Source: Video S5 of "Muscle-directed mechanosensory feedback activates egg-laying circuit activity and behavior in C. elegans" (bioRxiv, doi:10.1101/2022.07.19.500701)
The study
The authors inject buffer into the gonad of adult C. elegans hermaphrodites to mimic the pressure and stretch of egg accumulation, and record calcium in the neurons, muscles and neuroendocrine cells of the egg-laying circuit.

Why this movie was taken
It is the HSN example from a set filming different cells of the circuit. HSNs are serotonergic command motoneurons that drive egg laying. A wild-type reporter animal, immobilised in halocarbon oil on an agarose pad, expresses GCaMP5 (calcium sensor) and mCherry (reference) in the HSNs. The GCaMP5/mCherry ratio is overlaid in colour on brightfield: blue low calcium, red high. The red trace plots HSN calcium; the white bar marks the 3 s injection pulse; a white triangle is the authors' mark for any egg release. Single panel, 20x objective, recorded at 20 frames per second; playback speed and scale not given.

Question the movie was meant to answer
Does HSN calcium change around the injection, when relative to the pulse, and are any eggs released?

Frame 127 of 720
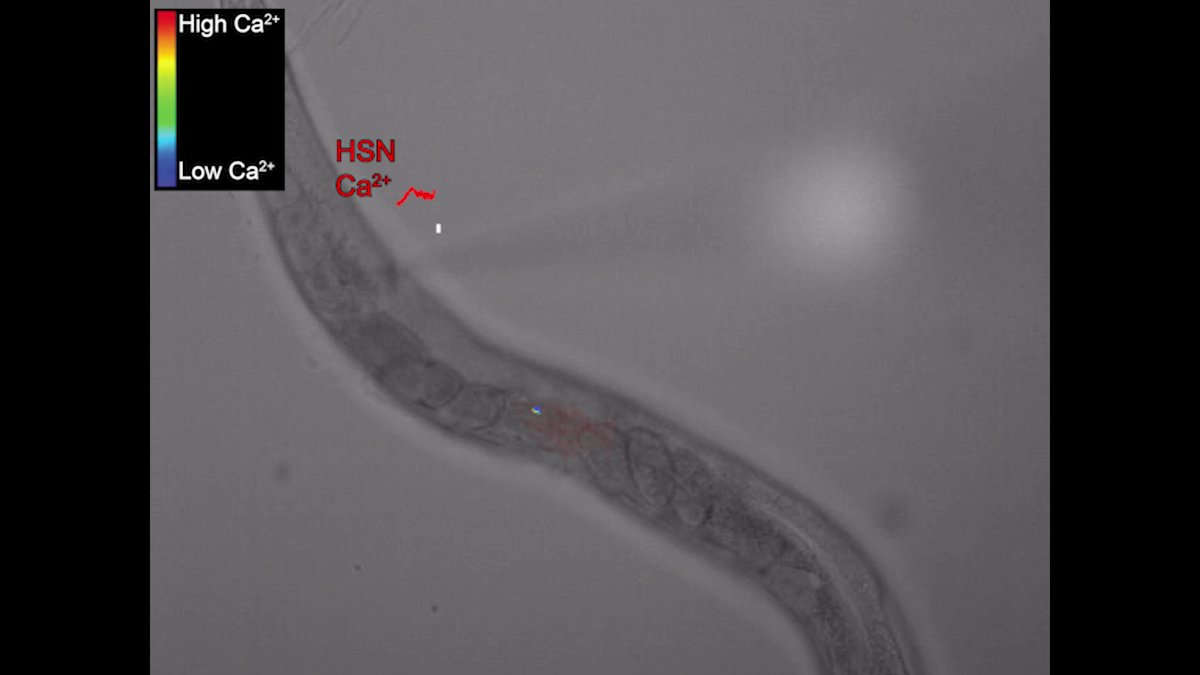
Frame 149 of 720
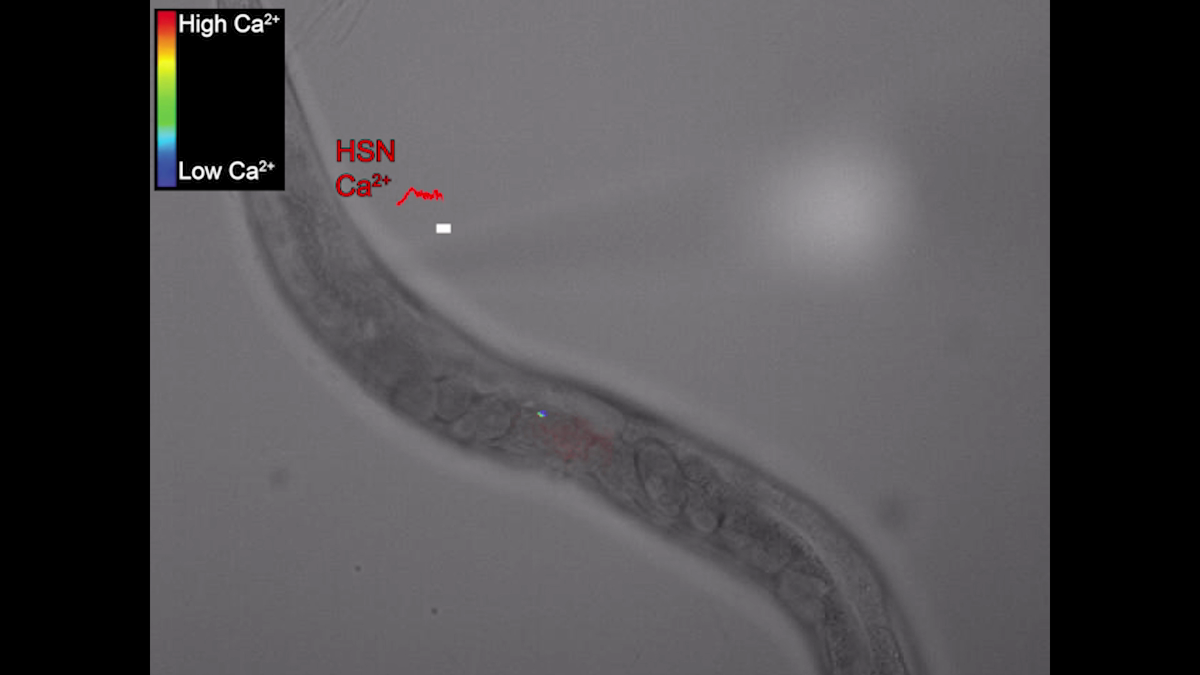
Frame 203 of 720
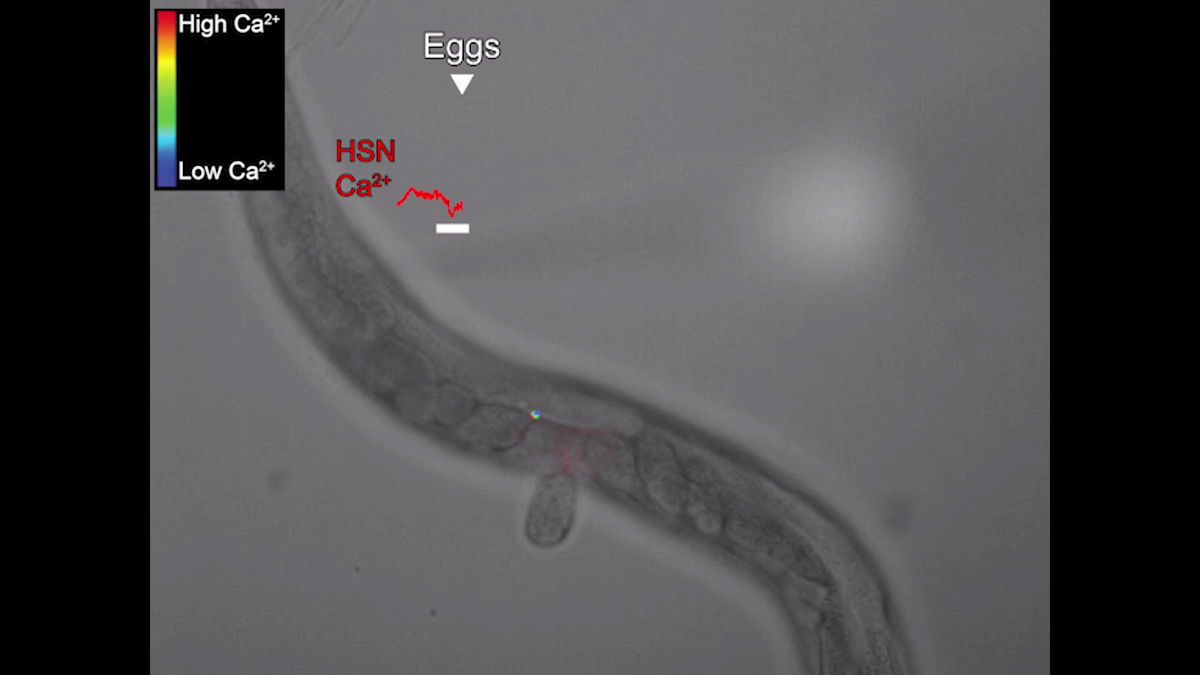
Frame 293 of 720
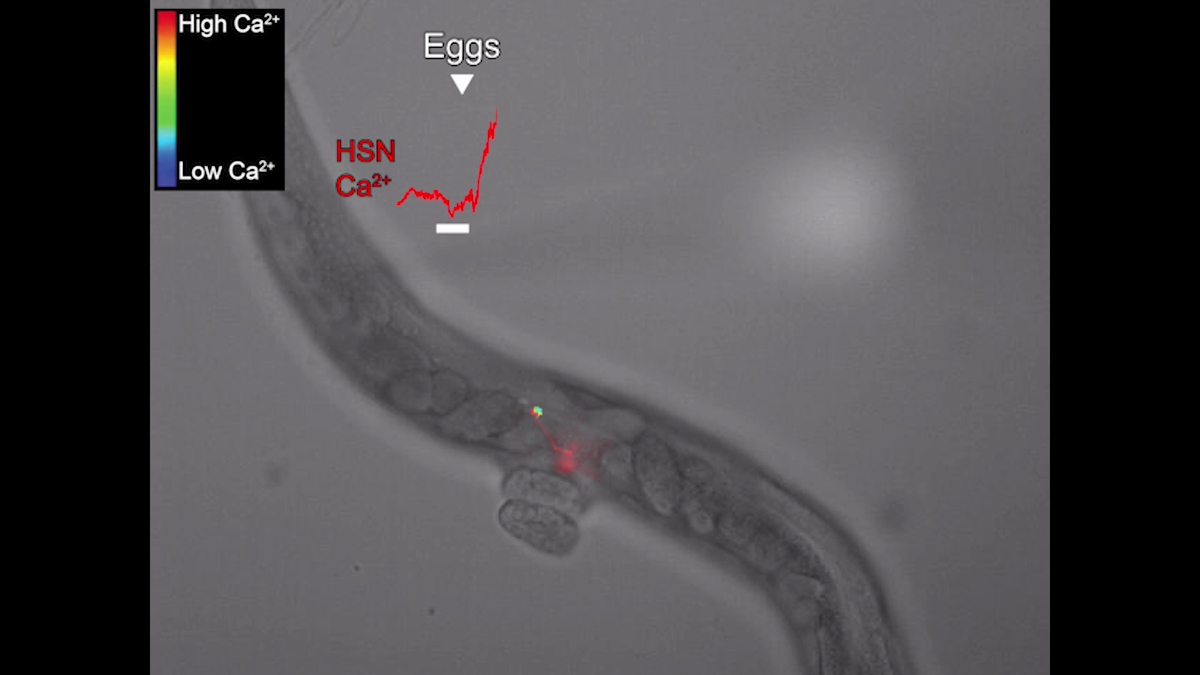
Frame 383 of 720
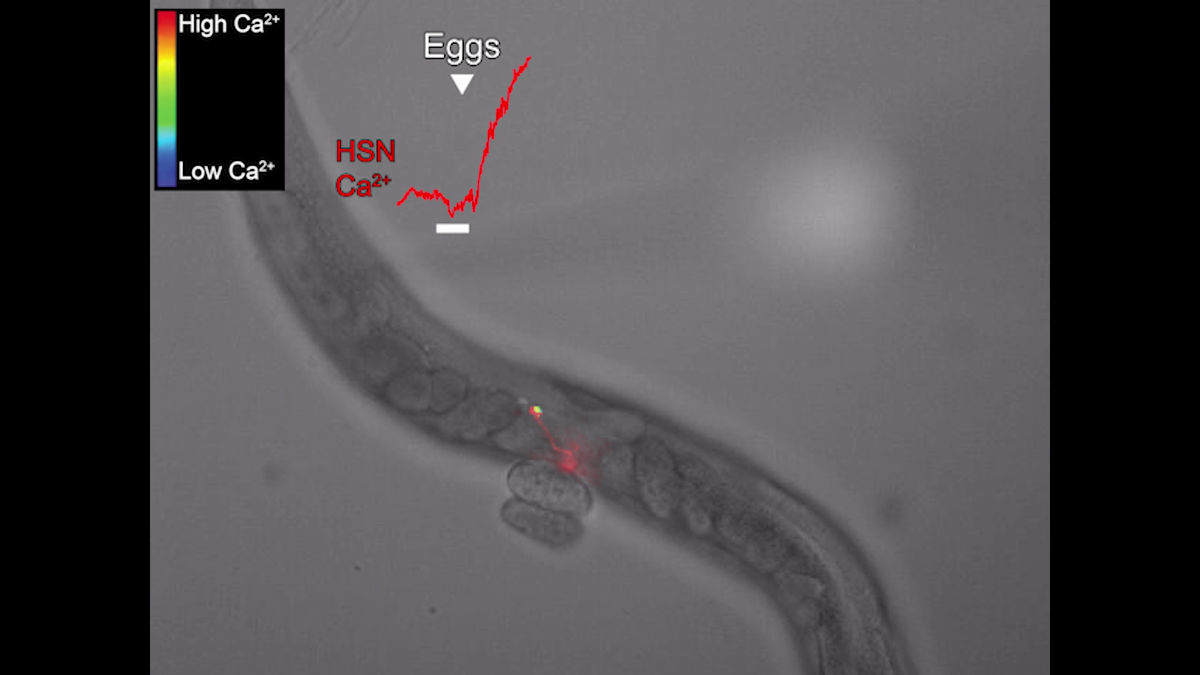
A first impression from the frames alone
Two eggs leave before HSN calcium begins its steep rise. Seen: an egg protrudes from the vulva by frame 203 and a second follows by frame 226, while the trace is still near or below its pre-pulse level. The steep climb is evident only at frames 247-293. Known: HSN is the command neuron, and in behaving animals egg laying normally falls within HSN transients. Inference: pressure plus vulval muscle stretch responses can expel eggs without a preceding large HSN burst, and HSN is recruited afterwards. A small or axon-only HSN signal, hidden by the high ratio at the vulva, cannot be excluded.

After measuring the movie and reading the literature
Injected worm lays eggs before command neuron fires
In one injected worm, two eggs popped out about two seconds before the egg-laying command neuron showed a large calcium rise, which fits the paper's own result that this neuron is usually the slowest cell to respond and is not needed for the response.

In freely behaving worms HSN leads: its calcium peaks about 2 s before an egg is released (PMC5142809). In this one injected worm the order is reversed. What was not tested comes first: no other movie films HSN (0 of 5), the muscles were not imaged here, and the paper gives no egg-to-HSN delay for individual animals. The order is seen; the cause is inferred.

The vulva is closed at frame 201, one egg is out at 203 and a second by 209, sooner than the first reader thought. That is 4.0 and 4.3 s after the pulse begins. The HSN trace is then slightly below its pre-pulse level; it passes 10% of its final rise at frame 253 and half at 293. Cell-body colour, read separately from the trace, changes in a sustained way from 217. Two of two eggs thus lead the steep rise by over 2 s.

HSN is not provably silent beforehand. Cell-body colour drifts slightly from about frame 187, and red at the vulva and along the line to the cell body strengthens before the first egg. A control argues that most of the vulval part is movement: total red around the vulva is unchanged through frame 201, while the surround dims as the core brightens, and the same measure finds the later rise. A small signal remains possible. The finished graphic also misleads, because bar and trace have different scales and the eggs appear inside the pulse.

The explanation is the authors' own. They call HSN the slowest cell, with half-maximum at 6.4 ± 4.0 s against 2.4 ± 1.2 s for vulval muscle, and draw egg ticks over the early part of the slow HSN rise (Fig 2E). Worms without HSN and with silenced VC neurons lay eggs after injection as often as wild type. None of 24 muscle-myosin mutants and none of 25 nemadipine cases laid eggs, so pressure alone does not push eggs out.

The second half of the reader's inference, that HSN is recruited afterwards, holds here but not as a rule. By my reading of Fig 2F about 8 of roughly 20 animals reach HSN half-maximum by 4.0 s, within the period when eggs emerge, and the mean HSN trace turns up before the first pooled egg. Muscle feedback is also not the whole story: HSN responds, though less, when most vulval muscle is missing. The movie is a clear single example of a published result.

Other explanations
1. A local HSN signal at the vulva precedes the egg (~8% as a real signal). For: core red, ridge contrast and soma colour rise from ~185-201. Against: total red is unchanged while the surround falls, ridge contrast vanishes at 203, hue is saturated, and the vulval muscles move during pulses (Fig S1J).
2. Egg passage itself recruits HSN (~20% as a contributor). For: vulval climb becomes steady from ~211-217, just after the eggs. Against: unc-54 animals do not lay yet show HSN peaks not lower than wild type (Fig 1B, 2K).
3. HSN responds to injection directly, slowly, independent of muscle (~25% as a contributor). For: residual egl-17 response. Against: that response is significantly reduced (Fig 2K).
4. Annotation misalignment or slow indicator (<7%). For: bar and trace scales differ. Against: egg pixels, triangle and soma colour agree; VC responds before its egg in the same type of display.
5. The dip at 150-180 is inhibition (~10%): coincides with movement; cannot be decided from rendered video.

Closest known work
Nearest: the source preprint 10.1101/2022.07.19.500701 (opened as supplement PDF): same experiment and conclusion; left over is only the explicit single-animal delay.
PMC5142809 (opened): in behaving worms HSN peaks ~2 s before egg release, and egg accumulation promotes the active state without HSN. Same: HSN-independent route. Differs: opposite order, no injection.
PMC12633729 (opened): same group; cites acute injection as inducing the circuit with vulval muscles among the first to respond; osmolarity study.
PMC10081309, PMC6363226 (not opened, search openings only): HSN outputs, no injection mentioned.

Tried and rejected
Timing from the finished graphic: rejected, scales differ. First trace digitisation included the text label, and bar/triangle detectors in checks failed; replaced by a check. VC trace digitisation failed because of the crop; frames used instead. Pre-egg vulval red as HSN calcium: tested by total-red control and not accepted. 'HSN follows eggs in every animal': rejected, about 8 of ~20 HSN half-maxima are at or before 4.0 s. Repeated frames: none found among kept frames.

